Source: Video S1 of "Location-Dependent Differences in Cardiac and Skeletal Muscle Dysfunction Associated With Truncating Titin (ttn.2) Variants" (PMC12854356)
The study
The authors made six zebrafish lines, each with a truncating variant at a different position in ttn.2, which encodes titin, a giant protein of the muscle sarcomere. They examine heart and skeletal muscle in embryos, and the heart in adults.

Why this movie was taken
It is cited in the part on skeletal muscle in the e232 line. This line has a small deletion and insertion in exon 232, so the predicted protein stops upstream of the titin kinase domain and M-band. The text cites the movie when describing homozygous (e232-/-) fish at 5 days post-fertilization. The file has no caption, so it is unsure whether all the fish are mutants or whether unaffected siblings are included, and whether any are touched during filming. The view is a single colour transmitted-light field with several whole larvae; no fluorescent marker is evident. Frame interval and scale are not given.

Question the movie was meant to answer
What do the larvae look like, and how, if at all, does each one move?

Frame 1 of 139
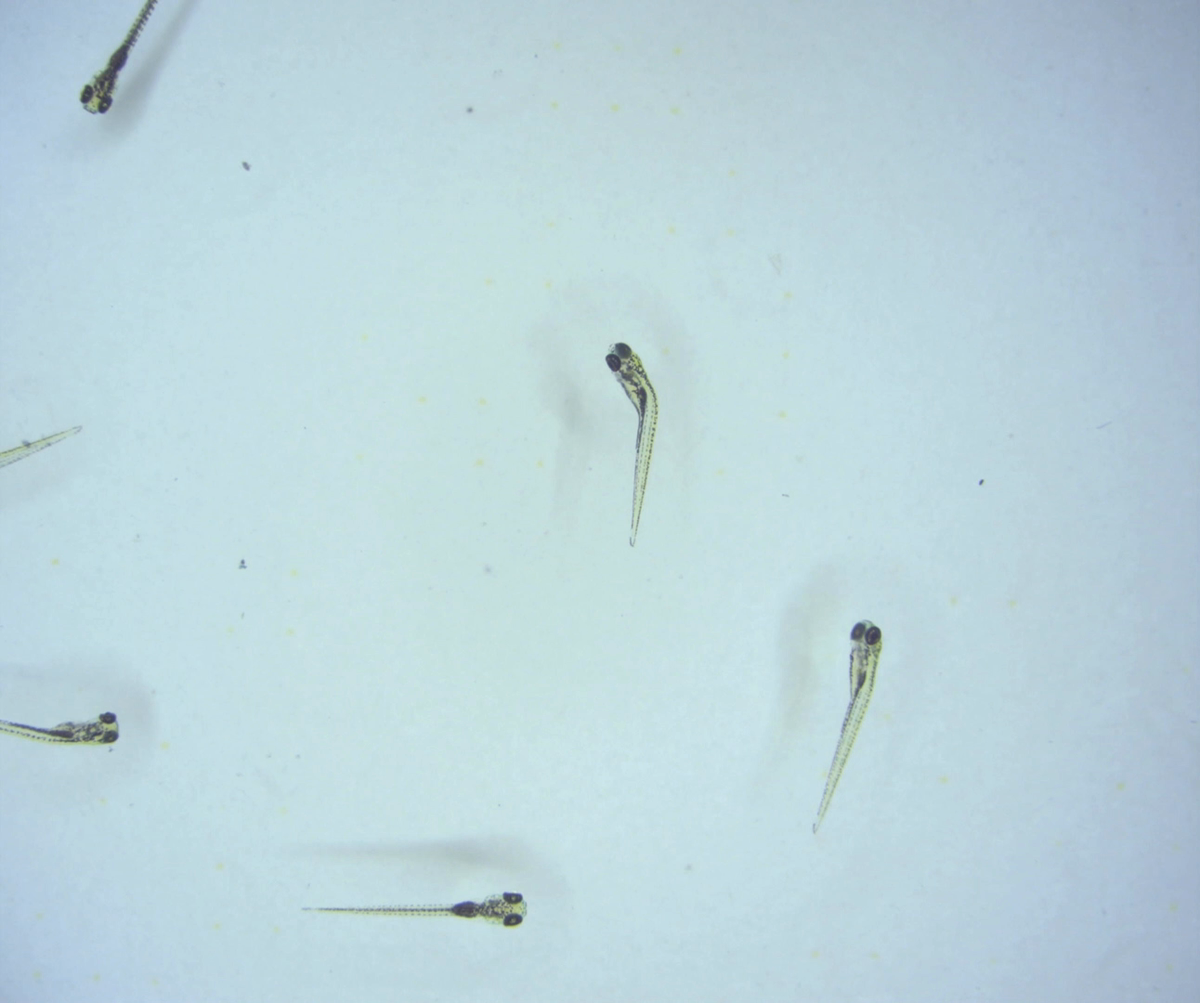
The system is the swimming muscle of whole zebrafish larvae at 5 days. Blocks of fast and slow fibres line both flanks of the trunk, and spinal motor neurons normally contract them alternately to bend the tail. Balance reflexes, fins and usually an inflated swim bladder help keep the back uppermost. Inside each fibre, titin spans half a sarcomere from Z-disc to M-band, acting as a spring and holding the thick filaments centred. The e232 truncation is predicted to remove the kinase and M-band end, so the movie asks whether posture and movement survive without it.

At least six larvae are in view, some cut off by the edge. They have developed large pigmented eyes, melanophore stripes and long, slender tails, so there is no gross failure of body formation. Two rest back-up and straight, with paired eyes spread symmetrically. The central larva lies tilted, exposing its flank, and its trunk flexes ventrally behind the head; the larva to its lower right is also tilted, with a milder bend. These postures could reflect weak or abnormal axial muscle, poor buoyancy, or a momentary contraction. Genotypes are not marked, and one frame cannot show who can swim.

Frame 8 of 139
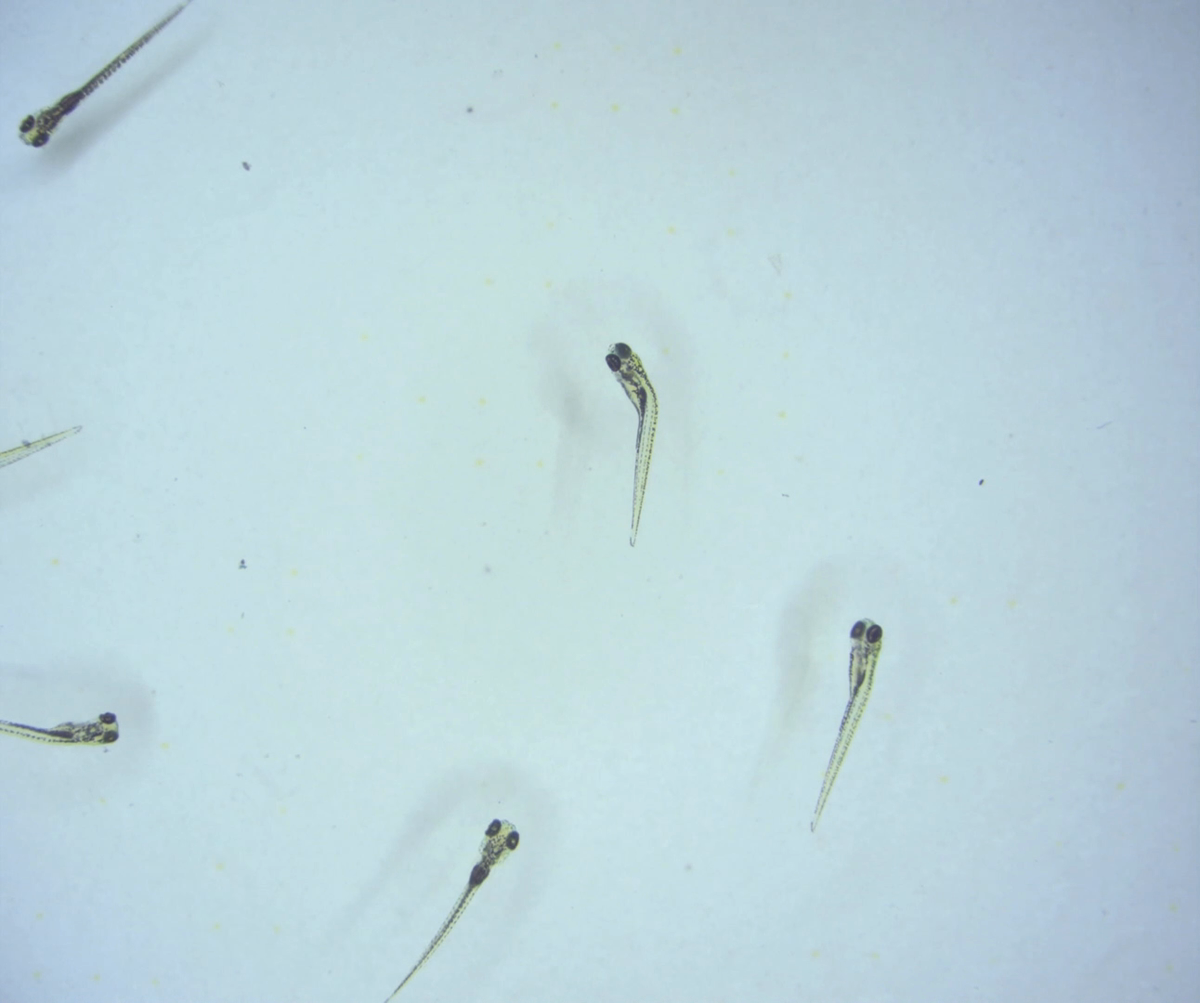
Two of the upright larvae now swim in brief bursts, so their spinal circuits and trunk muscle can bend the body hard enough to turn and propel it. The larva nearest the lower edge stays still through frame 5, curves its trunk at frame 6, and has turned roughly 55° to its left by frame 7. The upper larva also starts at frame 6, turns to its right, advances about a third of a body length, and is at rest by frame 8. Their near-simultaneous starts could reflect a shared vibration driving a startle through hindbrain reticulospinal neurons, or two spontaneous turns that coincide; no stimulus is visible.

The two tilted larvae stay in place, and the central one keeps the same bend throughout. That makes the momentary contraction suggested earlier less likely, and favours a sustained curvature. If the stimulus was shared, they failed to respond, but so brief a pause cannot establish paralysis or a titin defect.

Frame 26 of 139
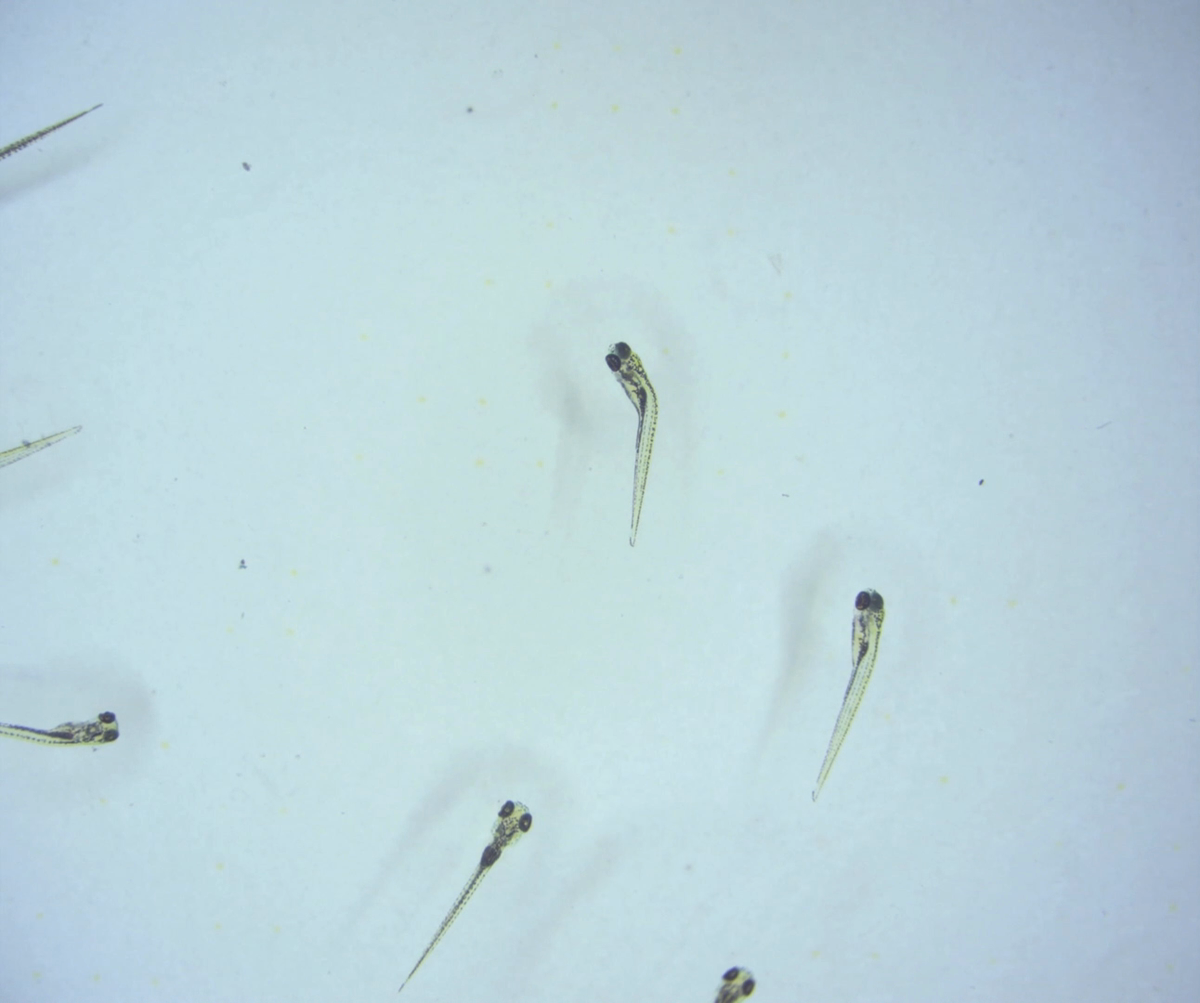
The tilted larva behind the central one can drive its trunk muscle, but the contraction carries it only a short way. It stirs at frame 13, its tail is bent at frame 14, and by frame 16 its body has rolled until just one eye shows. At frame 17 it is straighter but still on its side, and from frame 20 it lies tilted again, only about 15% of a body length ahead. Its stillness earlier was therefore not paralysis. Weak force, poorly coordinated bending or lost balance could each waste the stroke. Seen side-on, it has only a slim wedge of pigment above the gut, which could mean an uninflated swim bladder.

The upper upright larva beats forward at frame 13 and again at frame 22, leaving only its tail in view. The lower upright larva makes a brief bout of its own at frame 21, its tail fanned, and gains about 10%; another upright larva enters beyond it at frame 23. Starts cluster again, which modestly favours a shared stimulus, though chance remains possible.

The central larva keeps its bend and position throughout, making a fixed curvature more likely, while its ability to contract remains untested.

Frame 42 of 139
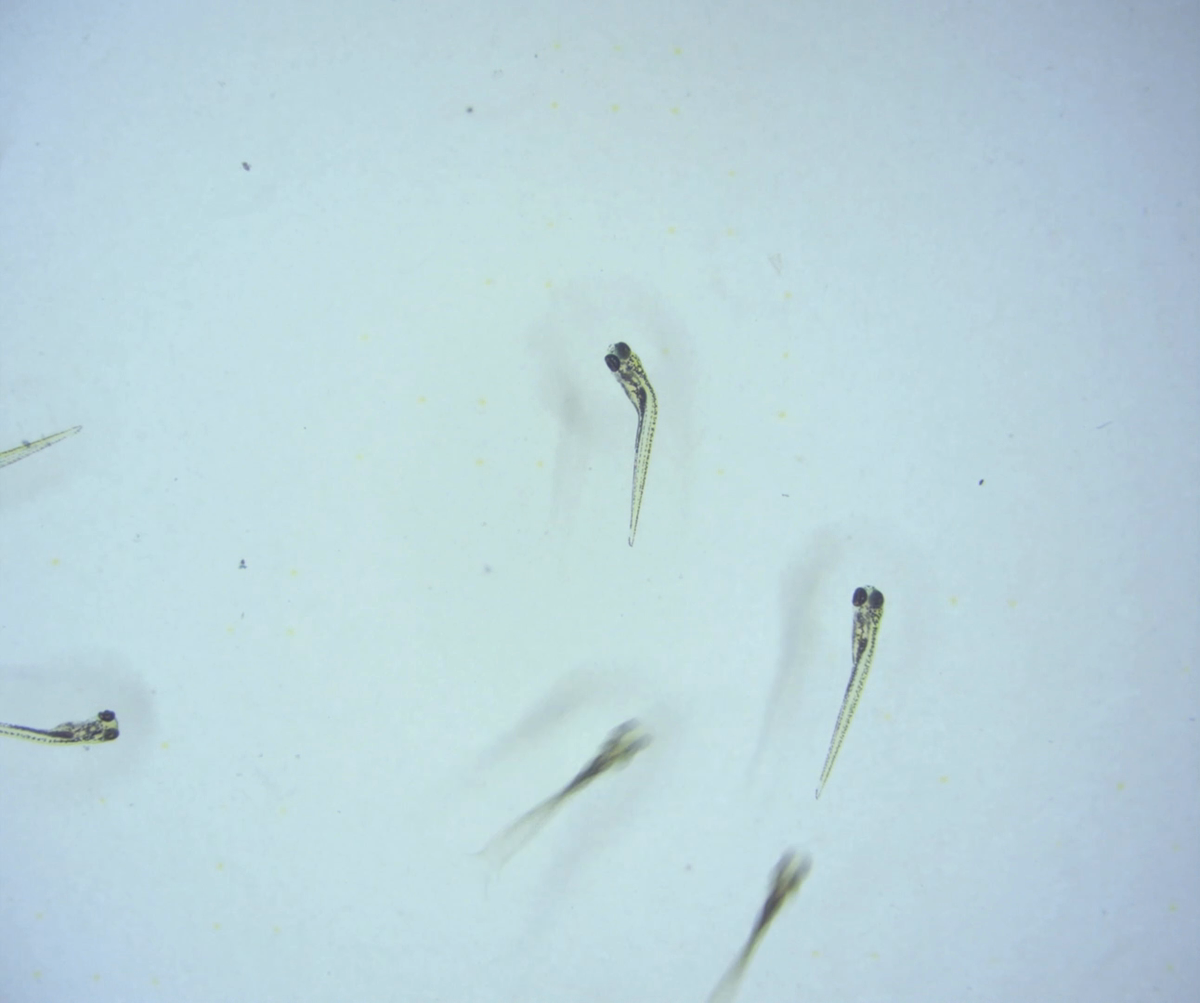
The upright larvae again turn spinal motor output into propulsion, while the curved and tilted larvae generate no visible swimming. Two of them stir in the same frame, 29: by frame 31 the lower one has turned about 20° to its right and advanced roughly a third of a body length, while the upper one leaves the field at frame 30. After a pause, both upright larvae near the lower edge start at frame 41 and are mid-swim at frame 42; motion blur spreads the tail into a fan, consistent with rapid left-right beating. Their trunk fibres therefore contract and relax fast enough for repeated bouts, with balance kept.

These coincident starts strengthen the case for a shared vibration or water movement, although spontaneous bouts could still coincide. If all were stimulated, the others' silence could lie in sensing, motor drive or muscle. The tilted larva rolls gradually toward back-up, exposing both eyes a little more without a visible stroke, so passive drift is possible. The central larva and the curved one at the left edge hold their shapes. This contrast fits a mutant-sibling mix, but genotype remains unknown.

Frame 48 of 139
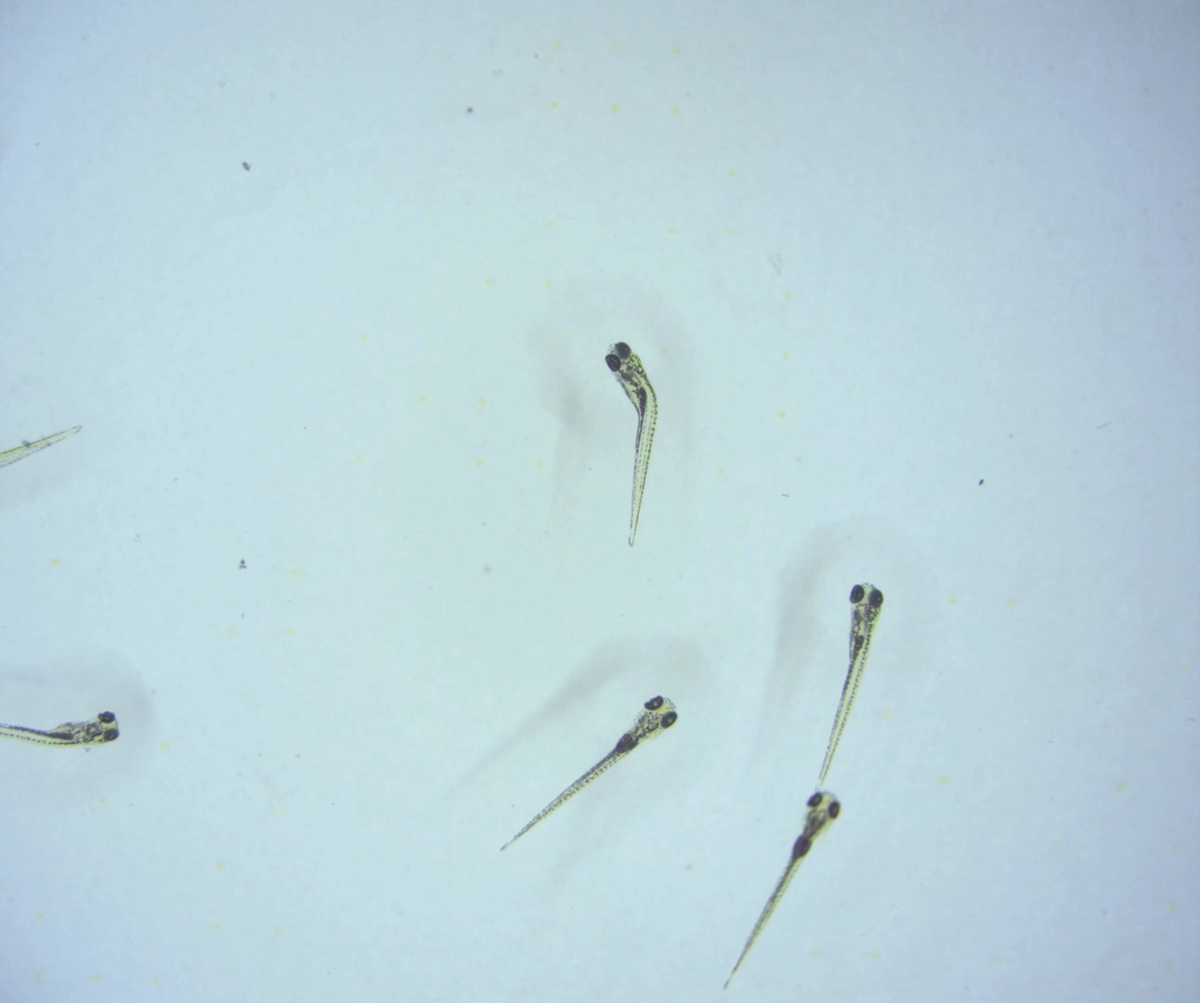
Both upright larvae end their swim bout and coast, the glide half of the beat-and-glide swimming that larval zebrafish typically use. By frame 43 the left one's tail has gone from a blurred fan to a straight line, and it has all but stopped by frame 44. The other holds its tail straight from about frame 44 yet keeps slipping forward in shrinking steps, covering roughly a tenth of a body length as drag slows it. Their trunk fibres therefore relax promptly after contracting, and both larvae stay back-up without visible corrective strokes.

The glide brings the second larva's snout to the tail tip of the tilted larva, which makes no visible bend or escape. Its tail tip and head shift only slightly, probably nudged by displaced water. The two may lie at different depths, so contact is unproven and this is not a clean touch test. The central larva and the curved one at the edge keep their shapes through another neighbouring bout, again without visible contraction.

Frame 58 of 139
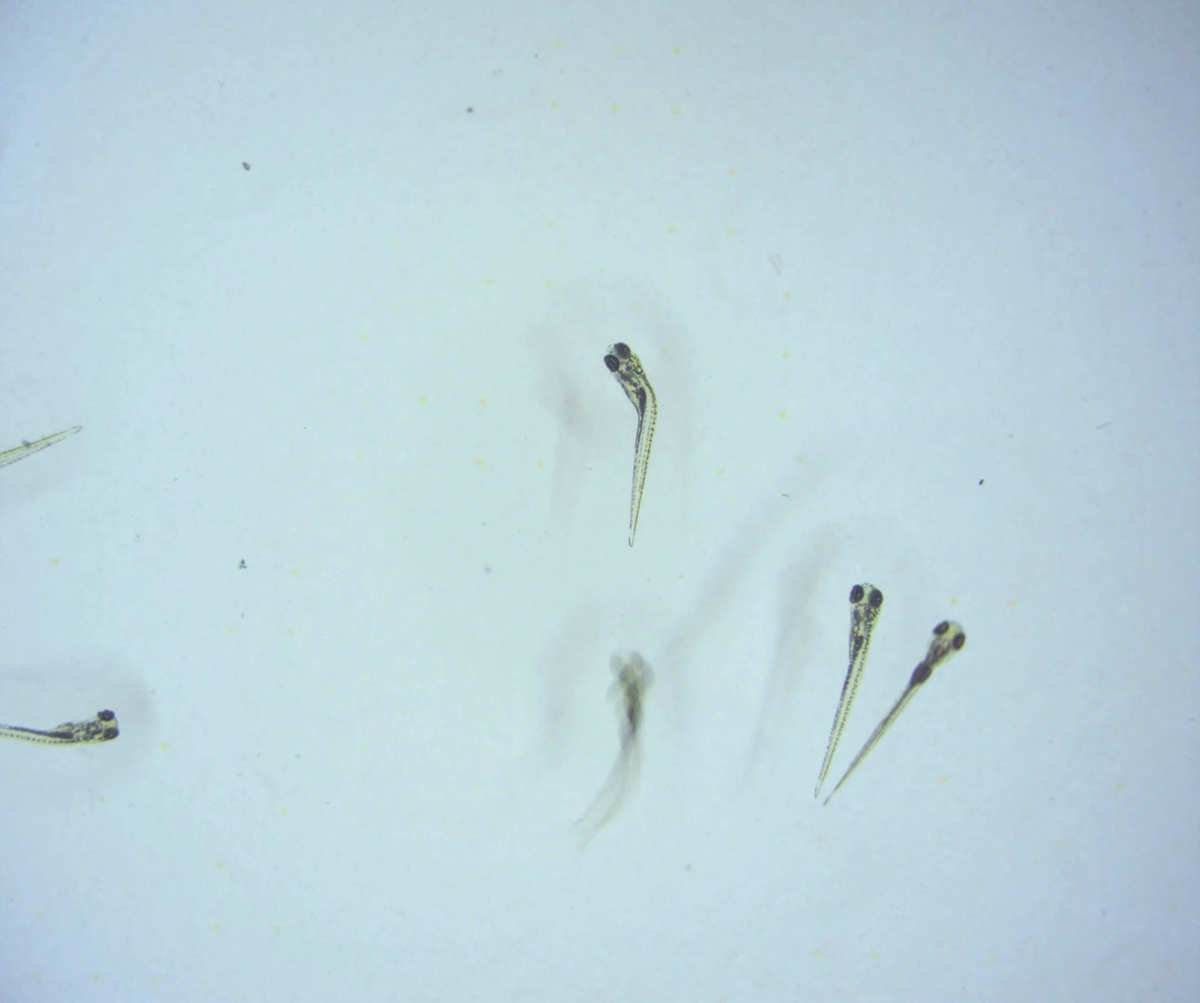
Swimming continues in the two upright larvae, but now as separate bouts rather than together. The one whose snout lay near the tilted larva's tail beats again at frame 50, its tail blurred by the strokes. It veers about 10° to its right, covers nearly a body length and coasts beside the tilted larva, slowing from frame 53. Its trunk muscle thus supports another forceful bout soon after the last. The left one stays still until frame 58, when it bends and turns leftward.

These staggered starts suggest that at least some bouts are spontaneous or locally triggered, weakening the shared-stimulus idea. The first could be steering around an obstacle, which remains a guess. The swimmer's softer focus and widely separated shadow suggest it floats higher, making contact less likely and fitting good buoyancy.

The tilted larva makes no visible stroke as the swimmer passes, and the central larva keeps its bend. Their threshold for moving may be high, or their motor output weak; genotype remains unknown.

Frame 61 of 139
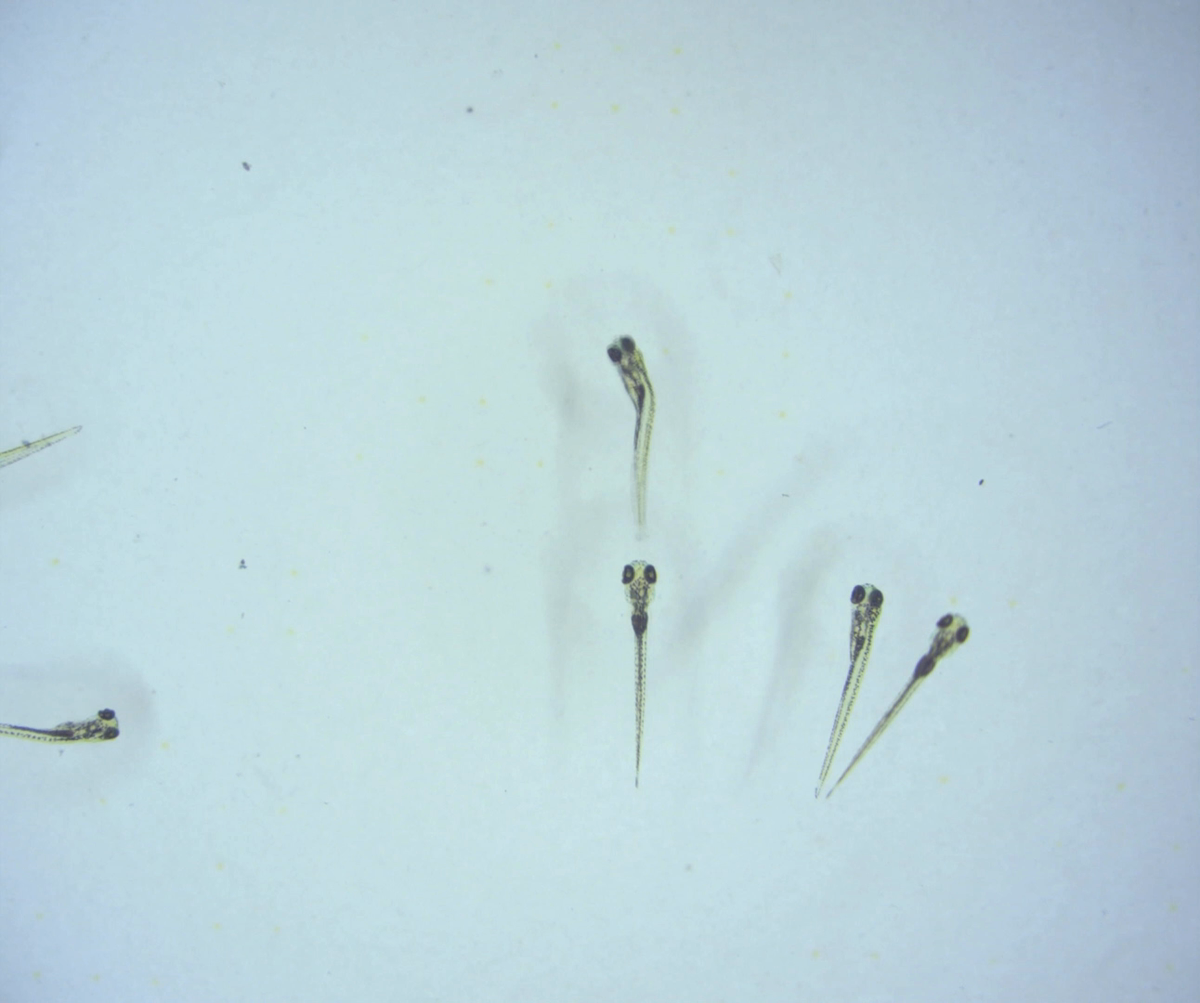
The central larva's body moves visibly for the first time, just as the left upright swimmer reaches it. The swimmer's tail goes from a curved turn to a narrow, blurred beat by frame 59, carrying it about 40% of a body length. By frame 60 it is straight and nearly stopped, its snout just behind the central larva's tail.

From frame 60 the central larva's tail blurs increasingly toward its tip, and by frame 61 it has shifted sideways, with its head a few percent of a body length farther forward. Water pushed by the swimmer, or contact, could displace it passively. But the blur continues after the swimmer stops, and the tail spreads slightly, so small, weak tail beats, perhaps touch-evoked, are plausible. The bend behind the head flattens from about 35° to roughly 26°, though blur makes that rough. It is not abolished, so the curvature seems to give a little with movement but is not released by it.

The tilted larva stays still while its neighbour creeps slowly forward, so any disturbance appears local rather than shared.

